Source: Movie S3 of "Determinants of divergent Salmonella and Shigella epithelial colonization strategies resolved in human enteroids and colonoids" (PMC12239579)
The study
The authors infect non-transformed human intestinal epithelium, grown from stem cells as 3D enteroids/colonoids or flat monolayers, and use time-lapse imaging to test what bacterial virulence factors do at different infection stages.

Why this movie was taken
It compares Shigella flexneri strains in human jejunal enteroid-derived monolayers. Left: wild type; middle: ΔospC3, lacking a type-3 secreted effector linked to inflammasome signalling; right: ΔicsA, lacking an actin nucleator. Bacteria carry puhpT-GFP, a reporter switched on in the host cell cytosol (green). Draq7, a membrane-impermeable nuclear dye, marks dead or permeabilized cells (magenta). Grey is DIC. Bacteria were centrifuged onto the cells, and gentamicin was added after about 40 min incubation. Each panel follows one invasion focus, imaged every 30 min; the printed clock (apparently h:min after infection) runs from 04:20 to 21:20. The scale bars differ in drawn length, so panels appear to be at different magnifications; their value is not given for the movie.

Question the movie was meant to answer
How do the intraepithelial bacteria and the Draq7 signal change over time at each focus, and does this differ between strains?

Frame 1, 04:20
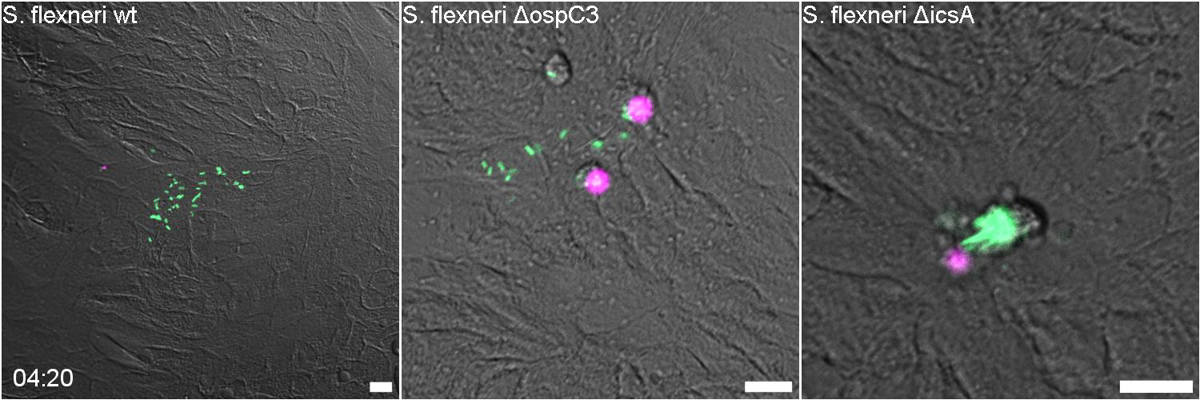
The jejunal epithelium is a sheet of joined enterocytes that can kill and expel infected members, and *Shigella* must multiply and spread before that happens. After invasion, the bacteria escape their vacuole. Host glucose-6-phosphate then switches on *uhpT*, so GFP reports bacteria that have reached cytosol. From other work, IcsA recruits N-WASP and Arp2/3 to build actin tails that push bacteria into neighbouring cells, while OspC3 inactivates caspase-4, which senses cytosolic LPS and triggers gasdermin D-mediated pyroptosis and extrusion. The mutants therefore test spread and death suppression separately.

By 04:20, all three strains have reached the cytosol. Wild-type bacteria lie as separate rods in a loose trail, probably across several cells, and the epithelium there is flat and Draq7-negative apart from a small distant speck. ΔospC3 bacteria are also dispersed, as expected with IcsA intact, but two rounded cells beside them have permeable, Draq7-filled nuclei; a third rounded cell carries GFP yet still excludes the dye. ΔicsA bacteria are packed into one mass in a rounded, apparently raised cell, consistent with growth without spread. A Draq7-positive nucleus touches this mass, but whether it belongs to the same cell is unclear. Earlier events were not filmed, and magnifications differ, so focus sizes cannot be compared directly.

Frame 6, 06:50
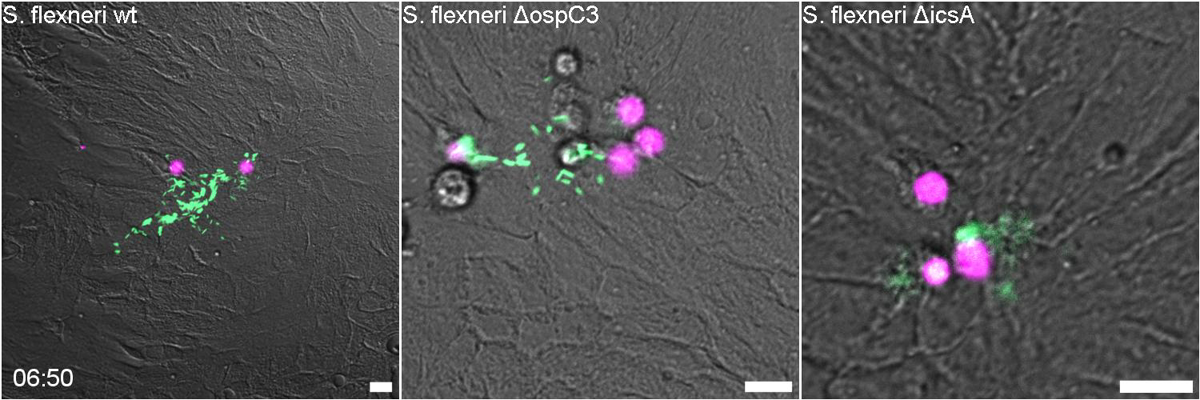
Spread and host death now separate the strains. Wild-type bacteria multiply and advance through the sheet: the loose trail thickens into a crowded focus that extends at one end, consistent with division plus IcsA-driven movement into neighbours. Two cells at its edge become Draq7-positive at 04:50 to 05:20, but none follow, so most occupied epithelium still excludes the dye.

ΔospC3 bacteria also spread, but host death follows them. A third nucleus fills with Draq7 by 05:50 where bacteria had been among rounding material, and a fourth by 06:50 beside a bright cluster at the advancing end. Other cells round up while still dye-negative, so rounding probably precedes permeabilization; a large round, dye-negative cell also settles beside that cluster, either detaching or drifting in.

The ΔicsA-filled cell collapses by 04:50: its compact mass shrinks as an adjoining nucleus takes up Draq7, suggesting the earlier positive nucleus belonged to another cell. Grainy GFP clouds beside the dead cells probably reflect bacteria or contents in ruptured cell remnants, rather than spread. A third Draq7-positive nucleus, without obvious GFP, appears by 05:50. From 06:20 a separate, smooth GFP patch becomes faintly visible on the other side of the dead cells, where none had been, so some bacteria may be starting to report from another host.

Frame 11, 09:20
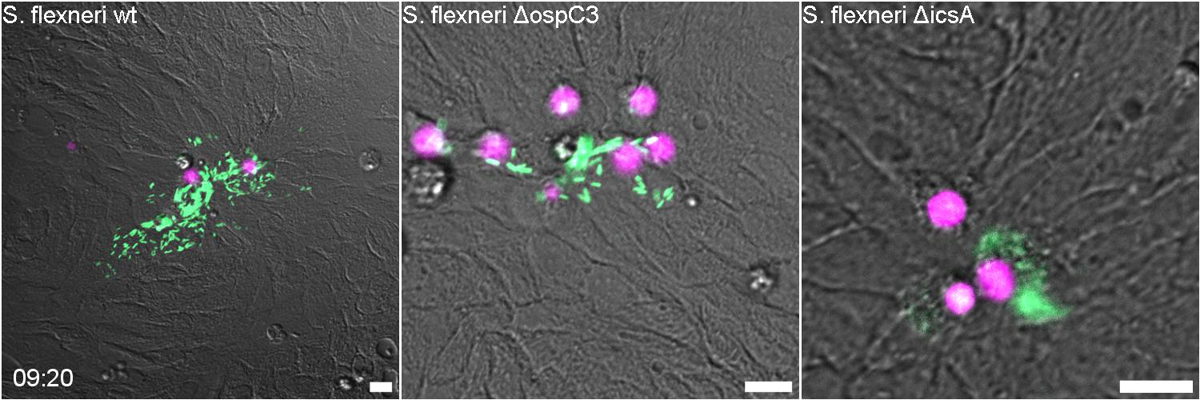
Wild-type bacteria keep multiplying and crossing cell borders while most of their host cells stay intact. The focus broadens and thickens on nearly every side, with individual rods now scattered beyond its edge. A cell beside an already dead nucleus rounds up at 07:20, and a small Draq7 signal appears within the focus at 08:50 but is not clear at 09:20, so death remains sparse.

ΔospC3 bacteria also increase, but their hosts keep dying. Nuclei become Draq7-positive at 07:20 and 07:50 where cells had rounded or loosened, and a smaller one appears by 09:20. Rods remaining between the dead cells suggest that spread partly outruns host death.

ΔicsA causes no new Draq7 uptake, yet the faint smooth GFP patch beside the dead cells brightens steadily into a dense, angular mass. This is probably confined growth in a dye-negative neighbour, seeded by separate invasion, late vacuole escape or uptake of released bacteria. The grainy clouds do not grow similarly, so they still fit debris.

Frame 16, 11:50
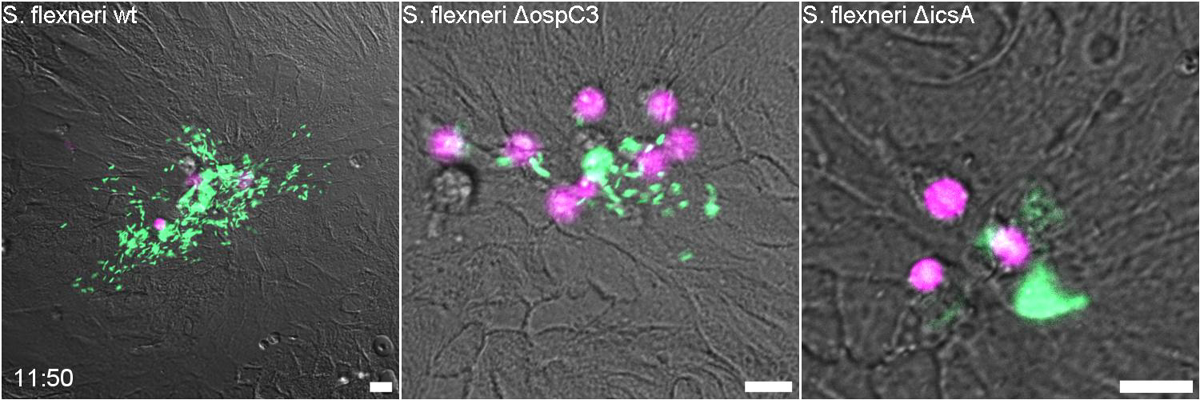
Wild-type *Shigella* now spread outward faster than the epithelium kills its infected cells. Rods fan out from nearly the whole margin, some well ahead of the dense centre, as expected if actin-propelled bacteria seed new cells and then divide there. One new Draq7-positive nucleus appears inside the focus at 10:50 and persists, so death is delayed or rare rather than abolished.

ΔospC3 bacteria also move into intact epithelium, sending a few rods and a small cluster beyond the dead cells. Death slows here: the small nucleus of 09:20 becomes strongly Draq7-positive by 09:50, and a small adjoining signal at 11:20 could be a fragment or another nucleus. Bacteria near the centre condense into a rounded, dye-negative mass, probably inside a contracting cell.

ΔicsA bacteria keep filling one cell. Their mass brightens and swells but keeps its angular, pointed outline, probably set by the host's borders, and this host still excludes Draq7. The grainy clouds shift without growing, consistent with loose remnants.

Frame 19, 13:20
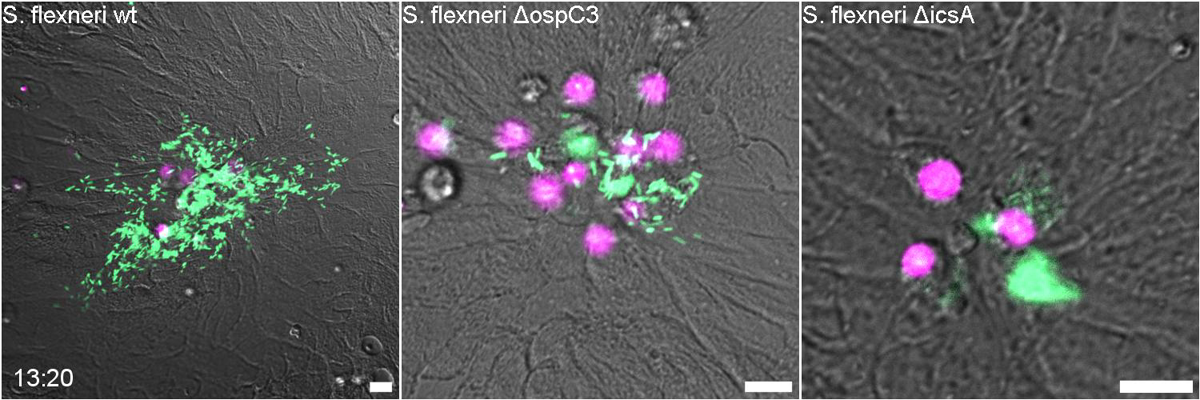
Host killing picks up again in ΔospC3, so the slowdown noted earlier was only a pause. A nucleus beyond the dead cluster, close to where a few rods had advanced, takes up Draq7 at 12:20 and stays positive. By 13:20, loosely spaced rods have drawn into tight clumps around another newly Draq7-positive nucleus, probably as their host contracts and ruptures. The rounded bacterial mass fades over the same period. Gentamicin entering a permeabilized host could explain this, as could lifting out of focus. Its nucleus may be the small adjoining Draq7 signal.

Wild-type bacteria keep filling and widening their focus, with rods spreading farther along both flanks. A dim Draq7-positive nucleus appears by 12:50 where a cell had rounded earlier, so death continues but still affects few of the occupied cells.

ΔicsA bacteria remain in their dye-negative host. Their mass broadens slightly and its point blunts, but it seeds no neighbours, so growth may be nearing the limit of one cell.

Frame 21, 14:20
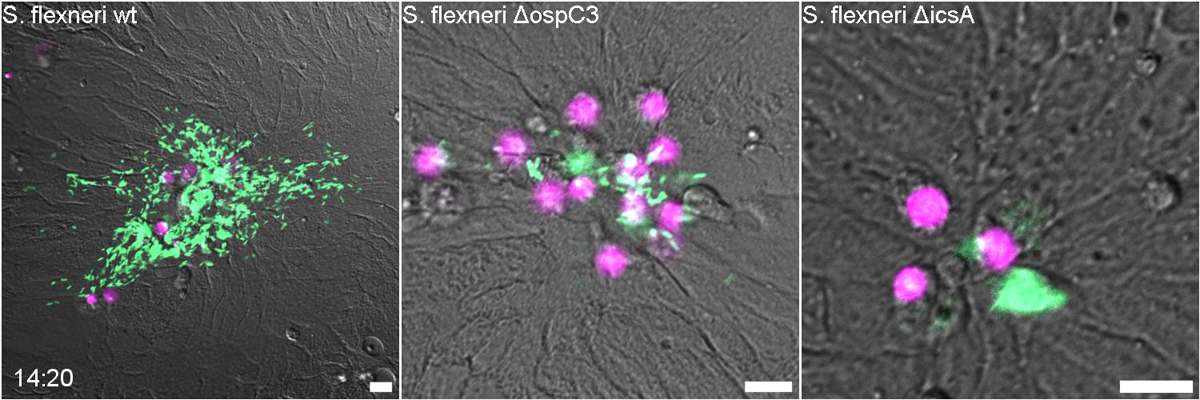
Without OspC3, host death is now catching up with the advancing bacteria. At 13:20, ΔospC3 rods still curved around an intact patch of epithelium. By 13:50 that arc has broken up, and two more nuclei take up Draq7 there: one brightens by 14:20, the other stays dim. The neighbouring bright clump also turns diffuse over a Draq7-positive nucleus. Its host probably ruptured, with gentamicin entry or lifting out of focus explaining the GFP loss. By 14:20 a dye-negative cell rounds up beside the remaining rods, perhaps the next to die, while a faint rod lies farther out in intact epithelium.

Wild type also triggers death at its front. Two nuclei become Draq7-positive at 14:20 at the tip of one flank, where bacteria are sparse, so heavy bacterial load is probably not required. The crowded centre gains no clear new deaths.

The ΔicsA mass no longer grows and its host still excludes Draq7, supporting a single-cell limit.

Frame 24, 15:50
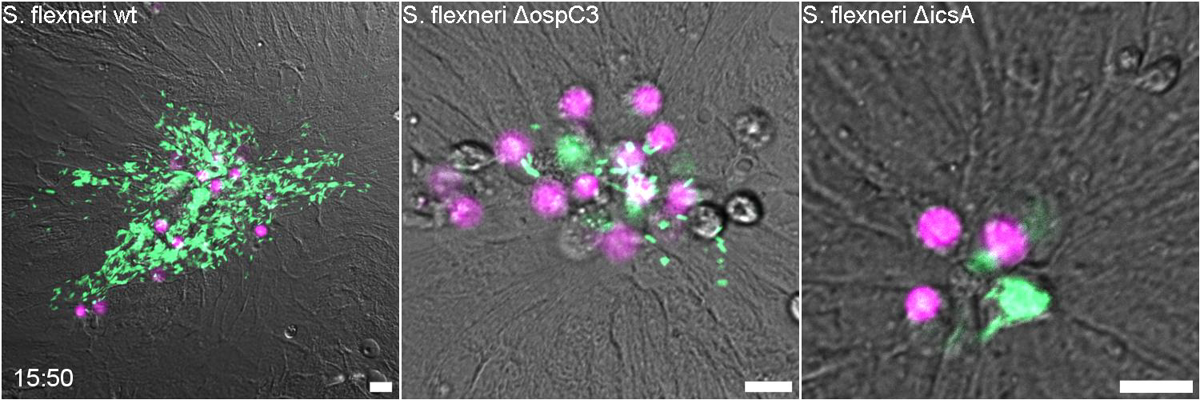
Death now reaches the crowded centre of the wild-type focus. Several central nuclei become Draq7-positive between 14:50 and 15:20, followed by others at the margin. The bacteria still gain ground, but more slowly: the occupied area grows by about a fifth in these 90 minutes. OspC3 therefore seems to delay death rather than prevent it. Late killing could reflect bacterial load or death pathways that OspC3 does not block. Most of the occupied area still excludes dye, and GFP stays bright.

ΔospC3 bacteria escape outward again, with rods forming a trail into flat epithelium by 15:50. At the opposite end, the large round cell that had excluded dye since about 06:50 loses its sharp edge and its nucleus fills with Draq7 by 14:50. Two cells beside the trail become sharply rounded yet remain dye-negative. Rounding therefore need not lead promptly to permeabilization; such cells may be extruding, or already loose, while still intact.

The ΔicsA host begins contracting from 14:50. One side of its bacterial mass rounds up while bacteria-filled fingers form opposite, narrowing to one long tail by 15:50. These are probably still-anchored parts of the retracting, dye-negative cell, not actin-driven spread.

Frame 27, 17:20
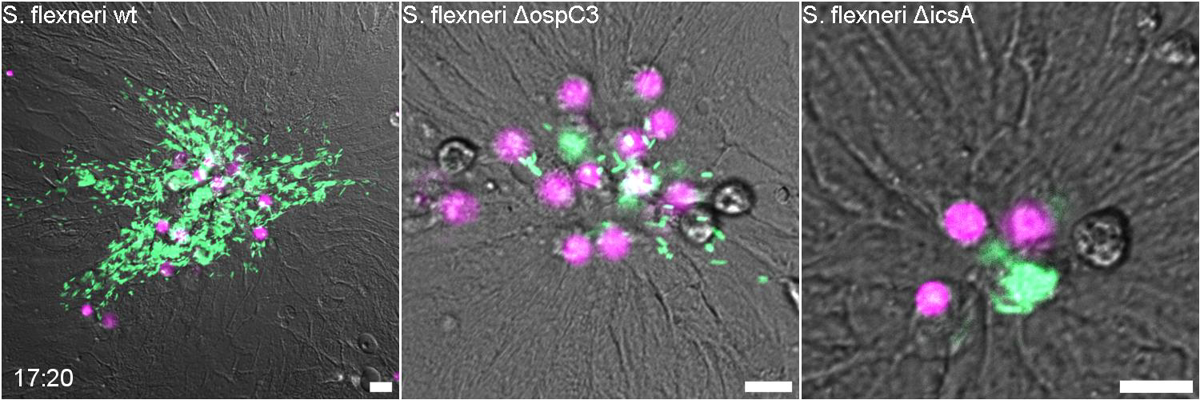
Wild-type *Shigella* keeps its hold on the epithelium: its focus stays densely GFP-positive and a thin line of rods extends from one tip. Deaths slow after the earlier burst, with one clear addition at the margin by 16:20, so the central deaths have not become a general collapse.

Without OspC3, killing continues behind the moving bacteria. By 16:20 a rounded cell at the cluster's edge becomes Draq7-positive, and punctate GFP beside it disappears, consistent with rupture and gentamicin reaching its bacteria. Yet rods still advance, with one well out in flat epithelium by 17:20. The two rounded cells by the trail remain dye-negative, now about two and a half hours after both were rounded, so rounding and membrane failure are clearly separable in time.

The ΔicsA host draws in its bacteria-filled tail, which shortens into a hook, supporting retraction over spread. It still excludes Draq7. Beside it, a GFP-negative, dye-negative cell appears at 16:50 and is round by 17:20. It may be an uninfected neighbour detaching or a loose cell drifting in.

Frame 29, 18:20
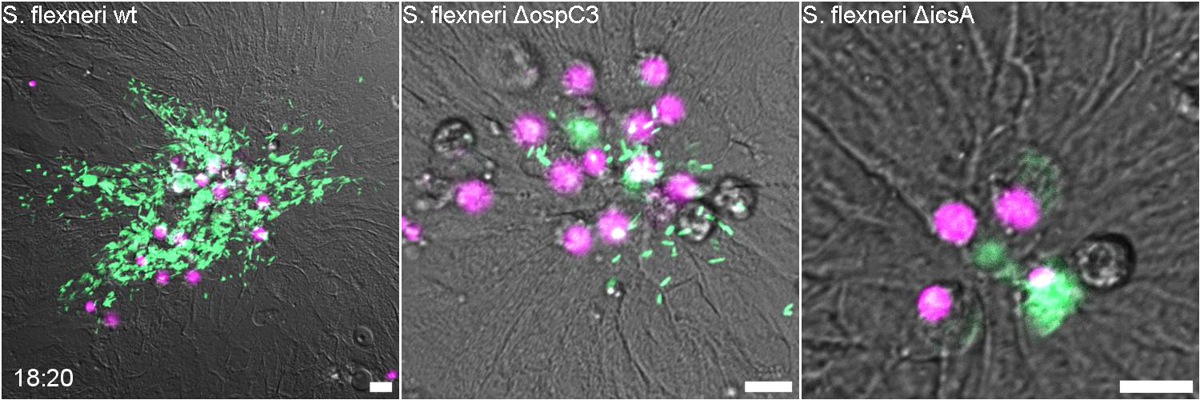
The ΔicsA host finally fails, about three and a half hours after it began contracting. It finishes rounding by 17:50, its tail absorbed into a compact bacteria-filled body that still excludes Draq7. By 18:20 a small Draq7-positive nucleus lights up within the mass, while GFP becomes dimmer and more diffuse. Contraction therefore came well before membrane rupture, and gentamicin can now probably reach the bacteria. The small nucleus may be condensed or partly hidden by bacteria. OspC3 is intact in this strain, so a heavily loaded cell can still die, though late; the pathway is not shown. Death ends this confined niche without visible spread to neighbours.

ΔospC3 rods, by contrast, keep leaving the dead cluster, with more scattered through flat epithelium by 18:20. The two rounded cells beside them still exclude Draq7, though one loses its sharp outline.

Wild type adds one Draq7-positive nucleus at its margin by 17:50 and another within the focus by 18:20, but the bacteria-filled area remains largely dye-negative.

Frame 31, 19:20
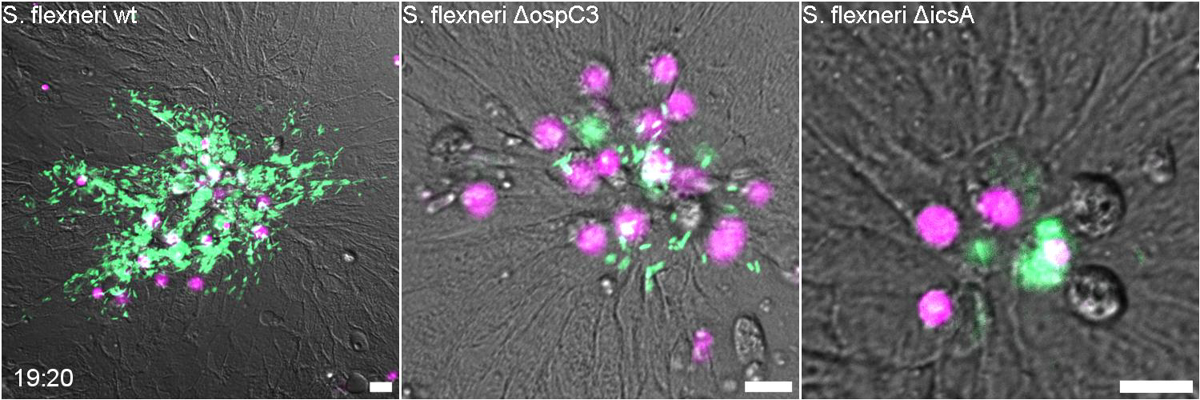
Without OspC3, the epithelium kills hosts along the escape route. By 18:50 two nuclei become Draq7-positive where the two rounded cells and nearby rods had been. The smaller fits the place of the farther rounded cell, which would then have failed about four hours after rounding. The larger carries GFP and lies close to the nearer rounded cell; it may be that cell or a newly invaded neighbour, because a smaller dye-negative body remains there too. A rod group nearby turns into a diffuse GFP patch that then fades, perhaps in another failing host. Surviving rods persist beyond the dead cells. Draq7-positive bodies that change position farther out are probably shed cells.

Wild type also kills more hosts: single nuclei light up near the centre by 18:50 and in one flank and the inner focus by 19:20. Most of its margin hardly advances, but by 19:20 a sparse file of rods runs from one flank across otherwise empty epithelium, as expected of bacteria travelling from cell to cell.

The ruptured ΔicsA host compacts and pinches into two lobes around its Draq7-positive nucleus. GFP becomes bright again, so the earlier dimming did not show bacterial killing; retained GFP cannot prove survival either. A second dye-negative round cell appears alongside, either detaching or drifting in.

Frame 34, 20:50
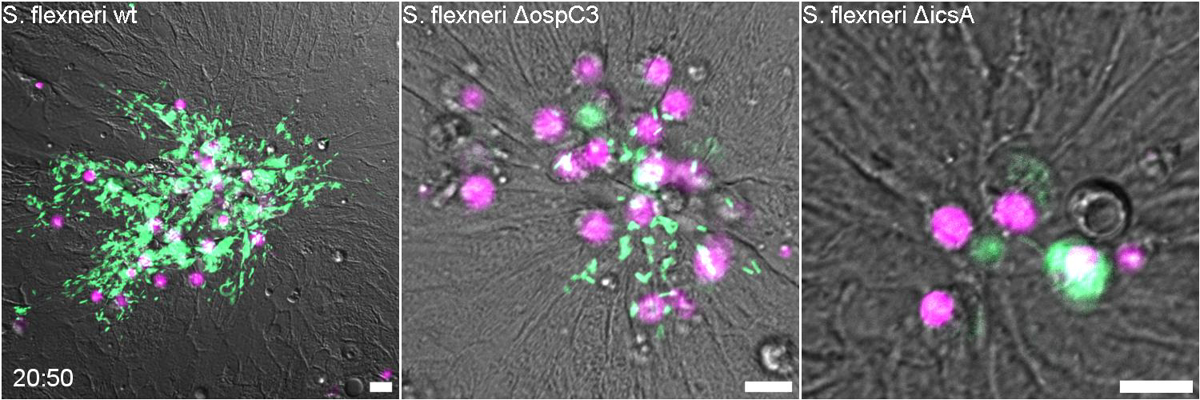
*Shigella* founds a new site outside the wild-type focus. The file of rods leaving one flank ends about three nuclear diameters beyond the edge, where scattered rods at 19:50 become a dense GFP-positive cluster by 20:50, consistent with IcsA-driven travel followed by division in a fresh host. A Draq7-positive body lies against this outpost. Elsewhere the focus barely widens and stays bright, with new dead nuclei at two margins and near the centre.

ΔospC3 rods multiply and fan farther into flat epithelium beyond the dead cluster. By 20:50 a round Draq7-positive nucleus lies among rods at this front. It need not be a host killed there: a similar loose nucleus off to one side at 20:20 has gone, and an irregular two-lobed Draq7 body beside it has lain there since 19:50, when dead material was shifting about. The smaller nucleus positive at 18:50 fades, perhaps through breakdown or lifting away, and the remaining round body breaks into fragments without clear dye uptake.

The ruptured ΔicsA host draws back into one rounded body around its nucleus, shifted from its original site with a thin strand trailing back, so it is probably detaching. Its GFP stays confined. Of the two GFP-negative round cells alongside, one develops a large vacuole-like compartment but excludes dye. The other shows Draq7 specks by 20:20, and a small Draq7-positive body lies there by 20:50, probably its nucleus.

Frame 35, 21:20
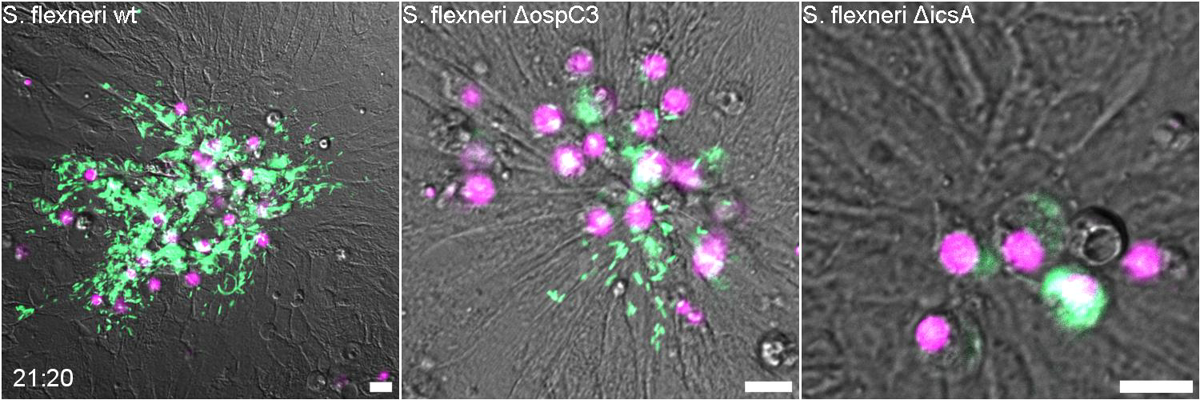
ΔospC3 bacteria keep advancing to the end, with more rods strung outward through flat epithelium at 21:20. The round Draq7-positive nucleus among them at 20:50 is gone while the rods remain, as expected of a drifting or shed dead cell, so it is not good evidence of killing at the front. The two-lobed Draq7 body persists there, now as two compact pieces, and is probably fragmented dead-cell material.

In ΔicsA, the small Draq7-positive body beside the ruptured host now appears as large as the other dead nuclei, favouring a whole dead cell, probably the second round cell. The vacuolated cell still excludes dye. Bacterial GFP stays confined to the compact host, while the grainy GFP cloud lies within a pale, swollen outline beside a dead nucleus, supporting a ruptured cell remnant.

Wild type's large, bright focus persists among scattered deaths. Its outpost beyond the flank is still densely GFP-positive, and the Draq7-positive body that touched it is no longer beside it. That body was therefore probably a loose dead cell, and the new host still appears dye-negative. Across these single foci, IcsA allows escape into neighbours, while OspC3 appears to delay host death.

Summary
*Shigella* invades enterocytes, multiplies in their cytosol, and is pushed into neighbours by IcsA-driven actin tails (mechanism known from other work, PMC4786538). The epithelium counters by rounding up, killing and probably shedding infected cells. Wild-type rods were already dispersed at 04:20, then formed a dense focus with rods fanning from most of its margin by 11:50; GFP-positive area rose about 12-fold by then and over 30-fold by 21:20. Host deaths stayed sparse until several central nuclei took up Draq7 at 14:50–15:20. Scattered deaths followed as expansion slowed, but GFP remained bright, and a file of rods leaving one flank at 19:20 founded a separate dense cluster by 20:50.

ΔospC3 had two Draq7-positive cells beside its bacteria at 04:20 and about eight dead nuclei by 11:50. Killing came in bursts, with GFP area falling by at least a quarter between 13:20 and 14:20, yet rods kept escaping and fanned into intact epithelium by 21:20.

The first ΔicsA-filled cell collapsed by 04:50. A second niche grew in one dye-negative neighbour until about 13:20. That host contracted from 14:50 and became Draq7-positive by 18:20, without visible spread. OspC3 therefore appears to buy time, and IcsA to supply the exit.

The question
The movie answers this partly. Within these foci the strains clearly differ. Wild-type GFP expands greatly while Draq7 appears late and sparsely for the area occupied (11:50, 15:50, 21:20). ΔospC3 GFP spreads too, roughly eight- to tenfold, but Draq7 is present early and accumulates around it, with bacteria moving beyond the dead cluster (04:20, 11:50, 21:20). Using dead nuclei as a size reference, wild-type GFP covers roughly 100 nuclear areas at 21:20 with about 25 Draq7-positive nuclei, against about 6 to 10 nuclear areas with about 20 in ΔospC3. ΔicsA GFP stays confined while few nuclei become positive (11:50, 18:20, 21:20).

By the end, wild type also has many dead nuclei, so OspC3's apparent effect is delay relative to spread. One focus per strain, differing magnifications, no uninfected control or complemented mutants, and unseen early events prevent conclusions about rates or typical behaviour. Some Draq7 bodies drift through or fade, so counts are approximate, and Draq7 does not identify the death pathway.

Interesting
1. Surrounding epithelium becomes radially arranged around the ΔospC3 focus, more strongly from about 13:20, and around ΔicsA, where the pattern is already partly visible by 05:50. It is weak around wild type, which is shown at lower magnification. Neighbours may stretch inward to seal gaps left by contracting or dying cells, perhaps also guiding spreading rods. I am fairly sure of the pattern, unsure of the cause. Test with membrane and myosin reporters, laser ablation and myosin inhibition.

2. Contraction or rounding can precede permeabilization by hours: about three and a half in the ΔicsA host, about five in a wild-type-panel cell (07:20 to 12:20), perhaps four beside the ΔospC3 trail, and at least seven in a round ΔospC3-panel cell (06:50 to 14:20). Extrusion and membrane rupture may be separable. Confidence is moderate, because some round cells could have drifted in or be uninfected. Test with z-stacks, caspase reporters and caspase-4 or gasdermin D knockouts; OspC2, which targets caspase-5 (PMC12977621), should be considered too.

3. The second ΔicsA niche was first detectable as a faint patch at 06:20, then filled its host by 11:50. Late vacuole escape, separate invasion or uptake of released bacteria could explain this delay. The growth is clear, its origin a guess. Test with constitutively labelled bacteria, a vacuole-rupture marker and mixed-colour infections filmed from inoculation.

